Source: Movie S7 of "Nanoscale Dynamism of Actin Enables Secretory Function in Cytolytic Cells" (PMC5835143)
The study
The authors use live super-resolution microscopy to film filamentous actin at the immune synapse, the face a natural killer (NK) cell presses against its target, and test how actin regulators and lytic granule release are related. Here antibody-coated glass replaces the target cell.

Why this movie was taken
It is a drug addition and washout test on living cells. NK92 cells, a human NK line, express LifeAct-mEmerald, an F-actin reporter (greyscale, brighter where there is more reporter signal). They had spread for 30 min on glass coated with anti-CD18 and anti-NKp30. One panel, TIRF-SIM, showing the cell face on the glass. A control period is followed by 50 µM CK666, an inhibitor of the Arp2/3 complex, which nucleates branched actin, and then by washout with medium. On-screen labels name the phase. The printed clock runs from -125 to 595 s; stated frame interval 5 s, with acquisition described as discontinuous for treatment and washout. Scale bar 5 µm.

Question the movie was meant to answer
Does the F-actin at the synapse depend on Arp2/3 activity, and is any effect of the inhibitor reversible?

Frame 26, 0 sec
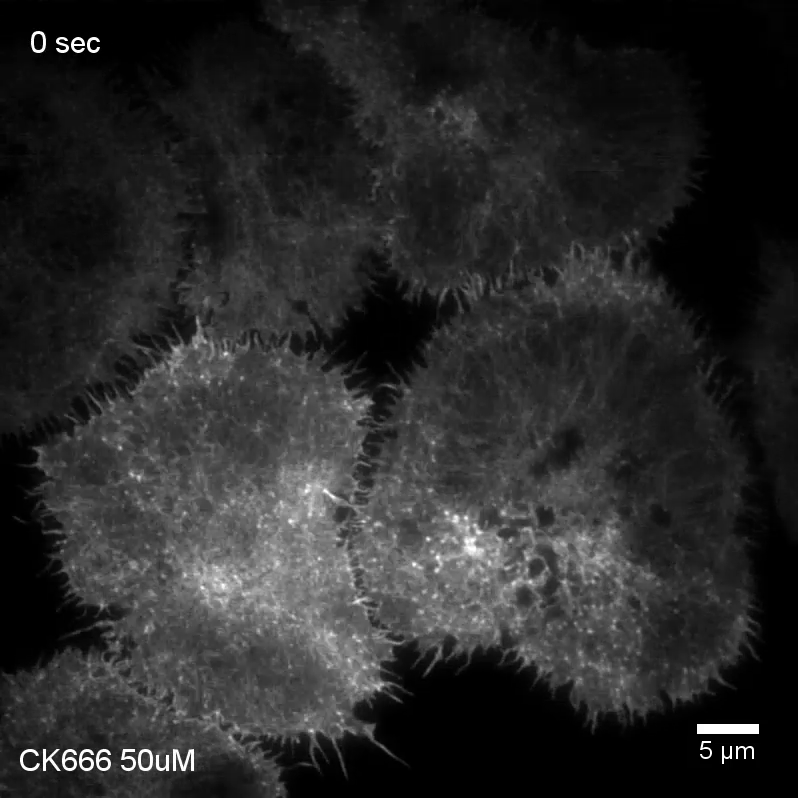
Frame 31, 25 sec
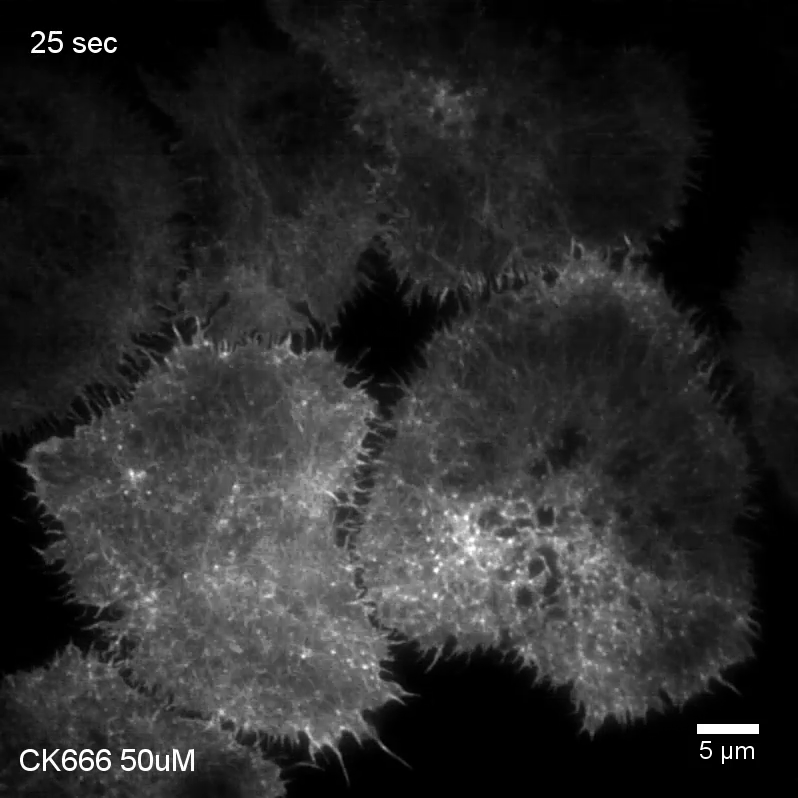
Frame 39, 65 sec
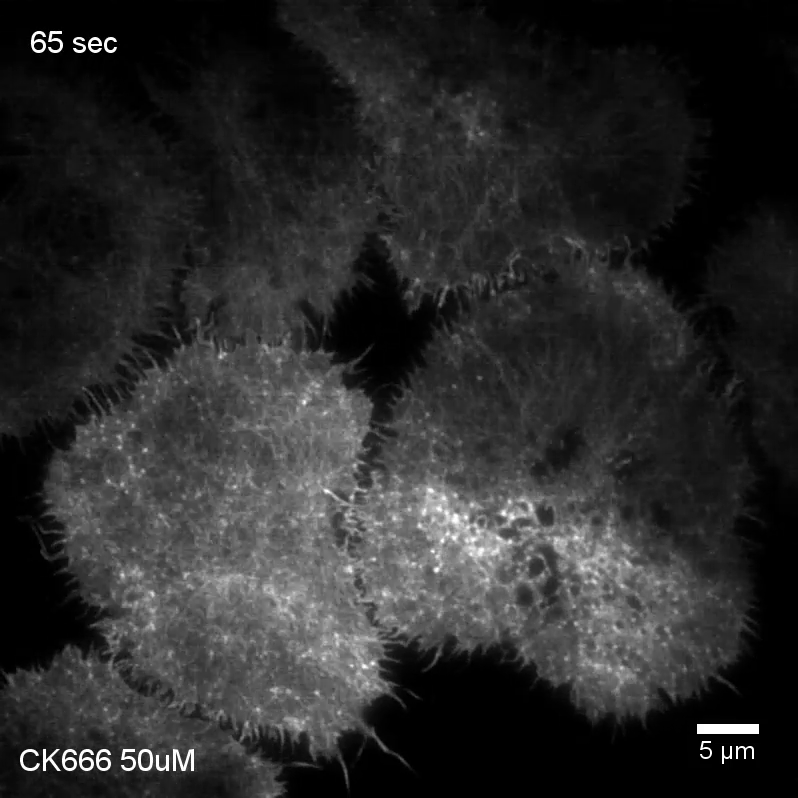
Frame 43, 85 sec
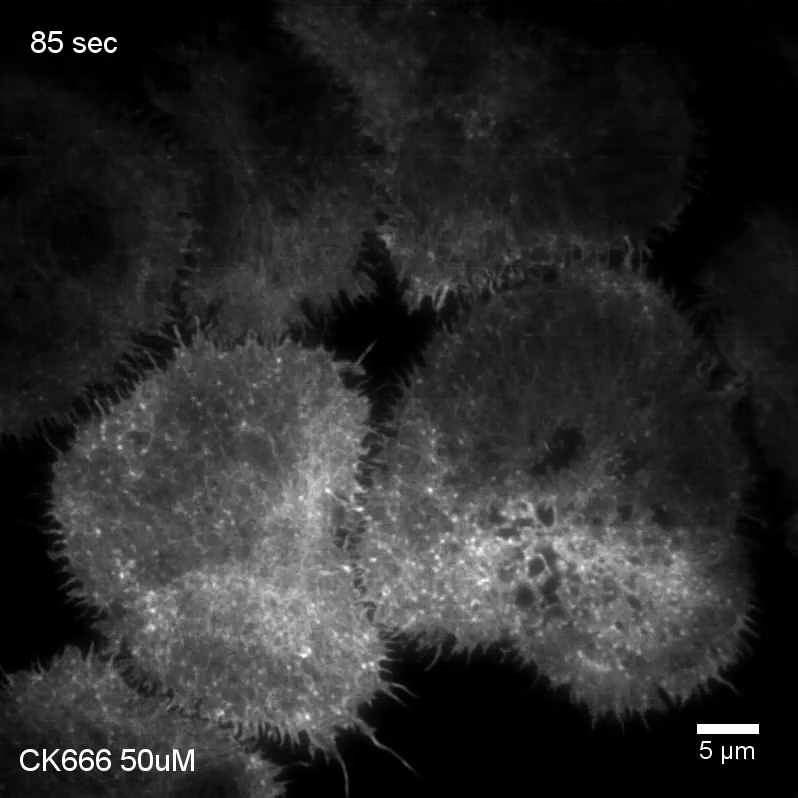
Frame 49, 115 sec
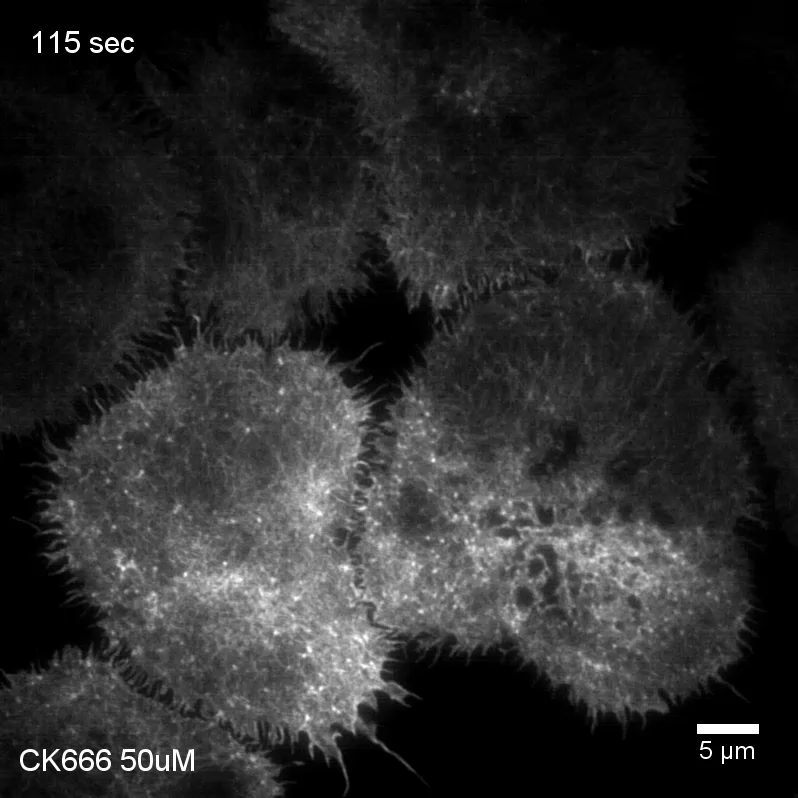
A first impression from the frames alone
One cortical site is reused for patch, aster, focus cluster and bundle across drug and washout. Frames: a bright patch with a short thick spike beside it is present at 0 s. The same spot holds the band centre at 80-85 s, the aster focus at 225-270 s, a bright focal point to about 310 s, a focus cluster at 345-405 s and another bright cluster near 510 s. A curved bundle ends beside it in many drug frames and again late in washout. Elsewhere foci turn over in seconds and zones travel, so repeated return to one place suggests positional memory, such as a long-lived adhesion, a bundle root, a clustered nucleation-promoting factor or a docked organelle (inference). The type of F-actin there changes with Arp2/3 activity, fibres in drug and foci in washout, while the place does not.

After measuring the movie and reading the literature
Actin-rich spot persists, but probably not specially
In one killer cell, a patch about 2 µm wide stayed richer in actin than its surroundings before, during and after a drug that blocks actin branching, but a test shows that the cell's generally slow-changing actin pattern is enough to explain such a spot.

The key test came out against a special site. The reader proposed that one spot near the flank of the brightest NK cell is reused through drug and washout. Surrogate movies with the same space-time statistics as this cell contain spots just as persistent (p 0.28 and 0.45). The test is conservative, but it removes the need for a dedicated local memory.

What is seen is real. Drift is at most 1.7 px. The most-occupied interior pixel is at the named place, above 1.5 SD in 97% of drug and washout frames; the next two reach 83% and 82%. The six named episodes peak within about 1.5 µm, though inside a preset search window. It is not static illumination, as its contrast rises and falls.

Several parts need correcting. The site was already the strongest interior maximum before the drug and stayed raised until the last two frames, so it is enrichment, not return. Two other places persist throughout, and at other analysis scales they tie with or outrank it. An untreated cell in Movie S6 keeps its map for about three minutes. Foci elsewhere do not all vanish in seconds: about 50 tracks last at least 260 s, none in the random-offset null. The site lies about 3 µm inside the flank. The bundle ends about 2 µm from it and is faintest in late drug, when the focus is strong.

The most interesting remnant is a focus that appears at 205 s, with Arp2/3 supposedly blocked, grows arms and stays near one point into washout. A strict link breaks once, so one structure or a relay cannot be told apart. About 40 other tracks also span drug and washout, so this too is not unique.

The paper reports stable global actin, foci without preferential location and foci loss within 45 s of CK666. Fig 3C plots a static actin component. Figs 4E and S4B show this cell and patch without comment.

The nearest known result is beta2-integrin arrays hosting returning actin cores in dendritic cells. What is left as new is one site in one NK cell, followed through one drug cycle. What keeps the pattern in place is untested: integrin, receptor, nucleator and membrane were not labelled, and no second CK666 movie exists here. Imaging CD18 and a membrane dye through washout in many cells would decide.

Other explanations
1. Dedicated long-lived organiser (LFA-1/NKp30 cluster or nucleator) at this site, about 20%. For: immobile anti-CD18 and anti-NKp30 glass; precedent in PMC4179490; the stationary focus. Against: not distinguishable from ordinary persistence, not unique. Needs CD18 or nucleator label: cannot be run.
2. Membrane closer to glass or an organelle pressing there, about 12%. For: the floor also rises (10th percentile ratio 1.28-1.55). Against: texture ratio reaches 1.30-1.38 around late drug and early washout, and foci and arms are discrete. Needs a membrane dye: cannot be run.
3. Static illumination or display, about 3%. Against: the ratio to the ring changes 1.22, 1.34, 1.30, 1.38, 1.43, 1.31, 1.25 over the phases.
4. Bundle as organiser: weak; about 2 µm away and faintest when the focus is strong.

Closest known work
PMC4179490 (opened), nearest: stable beta2-integrin structures in dendritic-cell podosome clusters host returning actin cores at about 17% of sites. Same: actin at fixed ventral places; CD18 is ligated here. Differs: labelled integrin, podosomes, no Arp2/3 washout. Left as new: only the description of one NK-cell site followed through CK666 and washout, 1 of 1 cell.
PMC5316839 (opened): HeLa asters under CK666. Same: aster with Arp2/3 blocked. Differs: no site followed through washout in the passages read.
PMC4355629 (opened): T-cell foci need Arp2/3, sit at receptor clusters. Same: receptors fix place. Differs: no washout in the passages read.
PMC6917489 (opened): B-cell foci replaced by fibres under CK666. Differs: no fixed site.
PMC5708734 (opened): CK666 removes most actin clusters in 20 s, bright ones tend to remain. Differs: NRK cells, no site memory.

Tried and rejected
Drift, saturation, static illumination. Site specific to drug: rejected, top control maximum. Site unique: rejected. Site more persistent than the cell's own space-time statistics predict: tested, not supported (p 0.28-0.55); an earlier, larger version returned no output. Long tracks as chance linking: rejected (0 against 48-52). Bundle at the site: rejected, about 2 µm away. Fine texture specially stable: no, 0.22 against 0.20 in the ring at 150 s. Eight literature searches found no same-site NK case.

